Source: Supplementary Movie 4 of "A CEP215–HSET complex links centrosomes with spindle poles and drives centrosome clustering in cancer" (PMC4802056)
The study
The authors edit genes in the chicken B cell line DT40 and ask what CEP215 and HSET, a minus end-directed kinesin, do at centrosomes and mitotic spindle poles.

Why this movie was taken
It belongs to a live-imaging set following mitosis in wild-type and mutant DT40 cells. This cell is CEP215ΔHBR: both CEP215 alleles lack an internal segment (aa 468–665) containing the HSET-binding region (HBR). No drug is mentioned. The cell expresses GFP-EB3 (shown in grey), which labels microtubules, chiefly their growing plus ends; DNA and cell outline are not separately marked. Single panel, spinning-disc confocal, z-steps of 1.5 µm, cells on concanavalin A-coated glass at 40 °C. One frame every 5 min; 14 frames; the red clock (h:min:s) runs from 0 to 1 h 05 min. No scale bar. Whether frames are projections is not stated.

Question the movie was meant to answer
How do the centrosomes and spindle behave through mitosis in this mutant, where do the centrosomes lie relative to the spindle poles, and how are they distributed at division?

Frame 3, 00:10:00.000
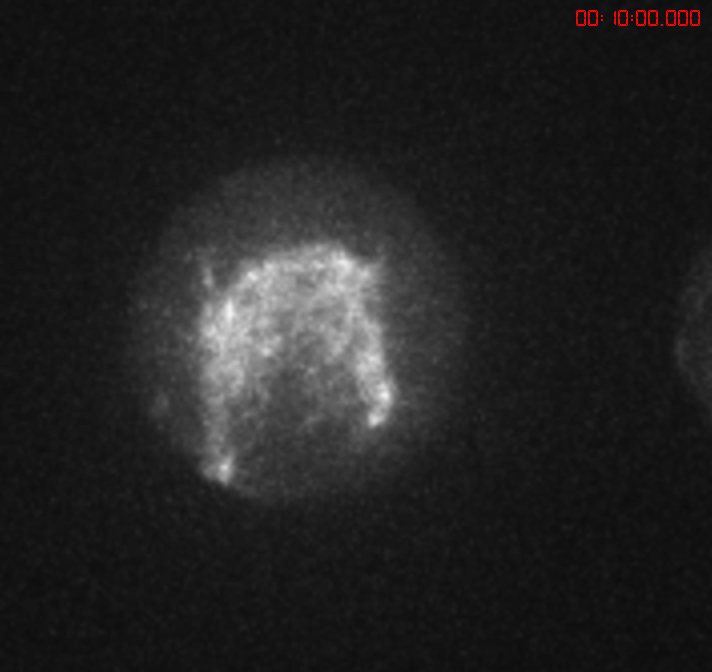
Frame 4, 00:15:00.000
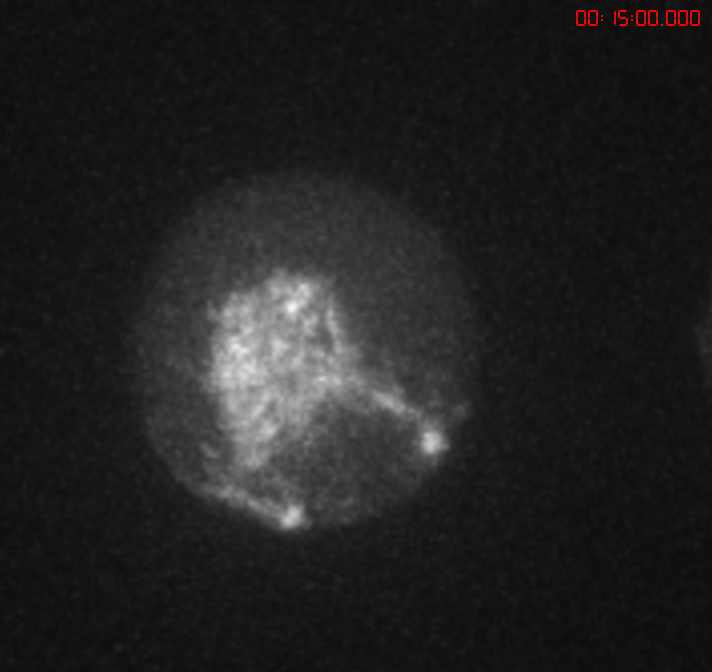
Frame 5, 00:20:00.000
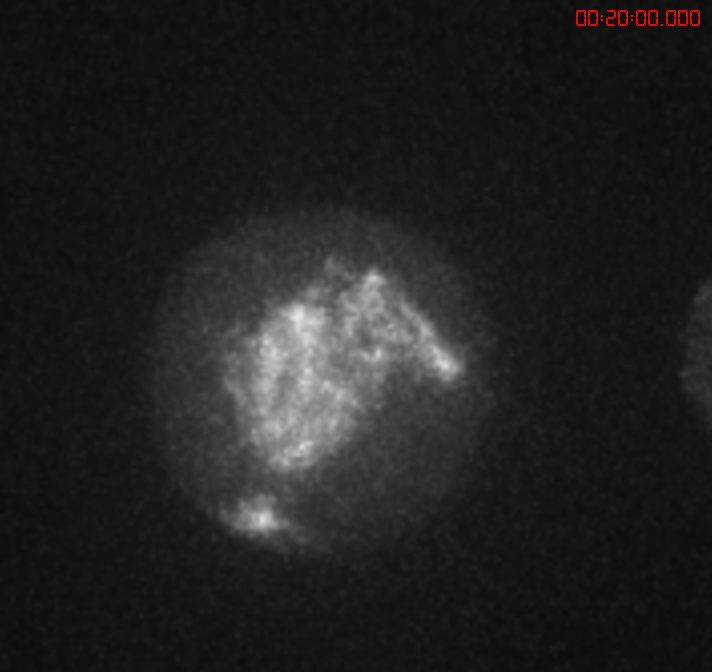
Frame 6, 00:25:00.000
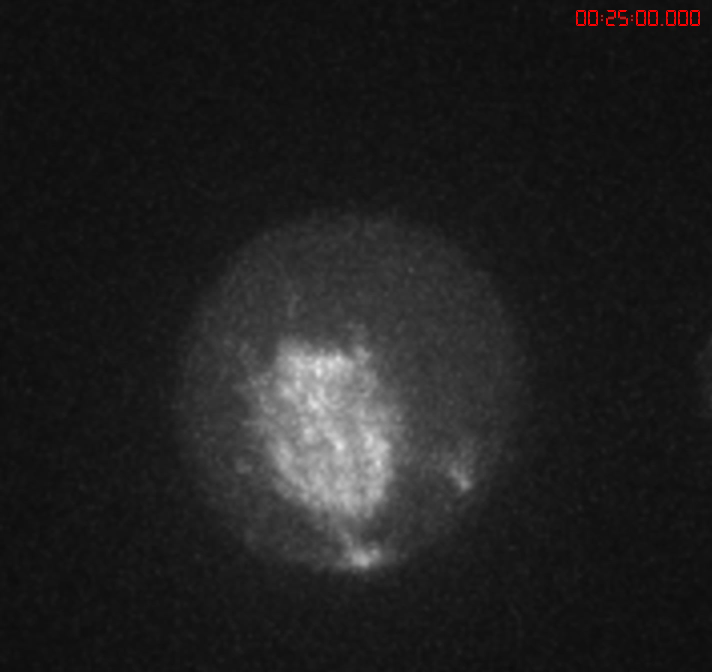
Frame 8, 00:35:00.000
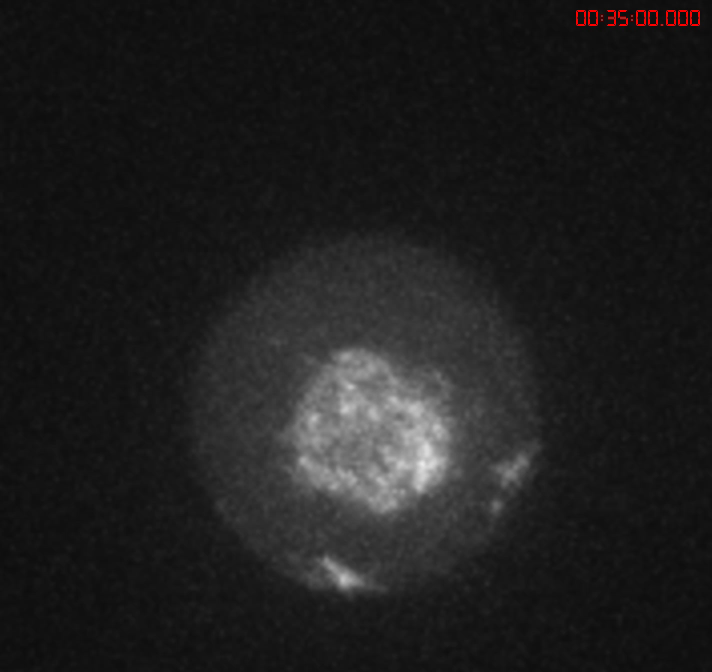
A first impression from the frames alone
Detached centrosomes spread and converge about a nearly fixed cortical direction, as if coupled to each other. Seen: both foci stay in one sector of the cell from 15 to 35 min and never take opposite sides. My rough estimates of the angle between them, measured from the cell centre, are about 60, 120, 50, 30 and 75 degrees at 15, 20, 25, 30 and 35 min. At 40 min they may be side by side, judging by a bundle tip with two spots. The direction midway between them changes much less, staying roughly within 45-65 degrees. In most intervals (15-20, 20-25 and 30-35 min, and 35-40 min if both are at the bundle tip) they move in opposite senses; 25-30 min is the exception. Known: antiparallel microtubules with kinesin-5 push centrosomes apart, and minus-end motors draw asters together. Inference: spindle tethers may not be the only constraint. The centrosomes may still interact through overlapping asters, or share a cortical domain rich in pulling sites, so that together they behave like a weak second bipolar system beside the acentrosomal spindle. The notes treat each centrosome as drifting or being tethered on its own. Oblique rolling of the cell could imitate part of this, and identities between 5 min frames are assumed.

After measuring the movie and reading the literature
Loose centrosomes share a side; coupling unproven
In one of three filmed mutant chicken cells the two loose centrosomes stay on the same side of the spindle and move apart and together again, but their opposite movements are no stronger than chance, their midpoint appears to drift outside the chosen frames, and no other movie shows paired movement.

In 1 of 3 CEP215 delta-HBR cells filmed, both centrosomes sit near the cortex on one side of the spindle, spread apart and come together again. The tests that could show they are coupled (3D tracking with a cortical landmark, ablation, motor inhibition) cannot be run on these files, and the tests that could be run do not establish it.

The geometry is real in projection. The angle between the EB3 foci is 61, 120, 48, 27 and 77 degrees at 15 to 35 min, and the midpoint stays within 44 to 65 degrees; error is about 3 to 4 degrees. At 40 min two maxima share a bundle tip, but both being centrosomes is a guess.

The stronger claims fail. Including 10 and 45 min, the midpoint ranges over about 63 degrees, the last point being uncertain, and varies as much as half the separation (ratio 0.86 to 1.04, against 0.35 to 0.57 in the chosen window). Opposite steps, 3 of 4 or 4 of 5, have chance probabilities of 0.31 and 0.19. Some narrower nulls give small P values, but on a window picked after looking.

Is there a physical link? EB3 signal between the foci exceeded rotated control chords at 15, 30 and 35 min. Most of that excess also lies on the outer flanks of the same foci, so each aster's own signal explains much of it. At 30 min too few pixels remain to decide. Overlap of asters is therefore not excluded.

Pure rolling of a rigid pair is disfavoured, since no single separation fits 20, 30 and 35 min on shells of 0.95 to 1.05 cell radii; partial rolling is not excluded.

Other cells do not repeat it. In Movie 3, the same mutant, foci stay opposite, and steps oppose in only 3 of 7 with correlation +0.75. In Movie 5, an HSET knockout, one focus travels 116 degrees and the other 8, though that cell lacks HSET.

A simpler account fits this cell: at 10 min the microtubule array is already a U with both tips on one side, so the one-sidedness need not be maintained by coupling. Shifting tethers, spindle turning and cortical pulls could then move each one; these causes are inferred.

The paper's caption reports complete detachment and abnormal segregation, and Supplementary Fig 6c pictures two centrosomes on one side in related mutant cells. Reversible separation is known in prophase (PMC7262599). What remains is the time course of one cell.

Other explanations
1. Aster-aster coupling, about 10%. For: opposed steps in 3 of 4 intervals; EB3 between the foci above rotated controls in 3 of 4 testable frames. Against: most of that excess is also on the outer flanks, so glow or each aster's own microtubules explain much of it; frame 5 was untestable and frame 7 nearly so; steps within chance; Movies 3 and 5 do not show it, though Movie 5 lacks HSET and Movie 3 foci are mostly near poles.

2. Shared cortical domain, about 12%. For: one sector for 20 min or more. Against: midpoint drift over 10-45 min; one-sidedness is there at 10 min. No cortical marker, so untested.

3. Pure rolling of a rigid pair, about 6%. Allowed 3D separations on a 0.95R shell are 90-130, 26-56 and 72-87 deg at 20, 30 and 35 min, with no overlap; on 1.0R, 84-133, 24-66 and 67-93, still no value common to all three, though 30 and 35 min miss by 1 deg; on 1.05R, 79-136, 23-74 and 63-98, where 30 and 35 min overlap but 20 and 30 min do not. Focus A at 20 min (r/R 0.69) may lie off the shell. Disfavoured; partial rolling remains.

4. Mistaken identities or foci, about 7%. A swap leaves separation and midpoint unchanged but makes 'opposite sense' meaningless. A at 35 min is a streak over 16-34 deg; the second spot at 40 min may be bundle texture.

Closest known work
PMC4802056 (opened; source): same cell, detachment and abnormal segregation in the caption, and one-sided centrosomes pictured in Supp Fig 6c. Left over: the time course of separation in this one cell.

PMC7262599 (opened by keyword): in prophase U2OS cells separation is reversible and the pair comes together after Eg5 inhibition, one centrosome moving farther; the opposing force needs microtubules and actin. Same: separation that reverses. Differs: before nuclear envelope breakdown, at the nucleus, human cells with a drug.

PMC9393730 (title and opening only): argues HSET may not oppose Eg5 in RPE-1.

Nothing in the titles and openings returned describes coupled motion of two detached centrosomes; that is a limited search.

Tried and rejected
First outline was too loose; replaced in a check. A check failed. Frame 3 outline was refitted in a check. Automatic detection in Movie 3 was swamped by noise, so foci were hand-seeded and refined; each side was assigned by eye. Movie 5 uses 5 frames where both foci were clear; frames 11 and 12 were left out as ambiguous. My earlier statement that no bridge was seen was by eye only; measured, there is a small excess between foci, mostly shared by the flanks. Its tether positive control returned values in only 2 of 4 frames (57 at 30 min; 47 and 40 at 35 min), too short elsewhere, so the bridge test is weak. Movies 7, 8 and 9 were not opened (limit of five).

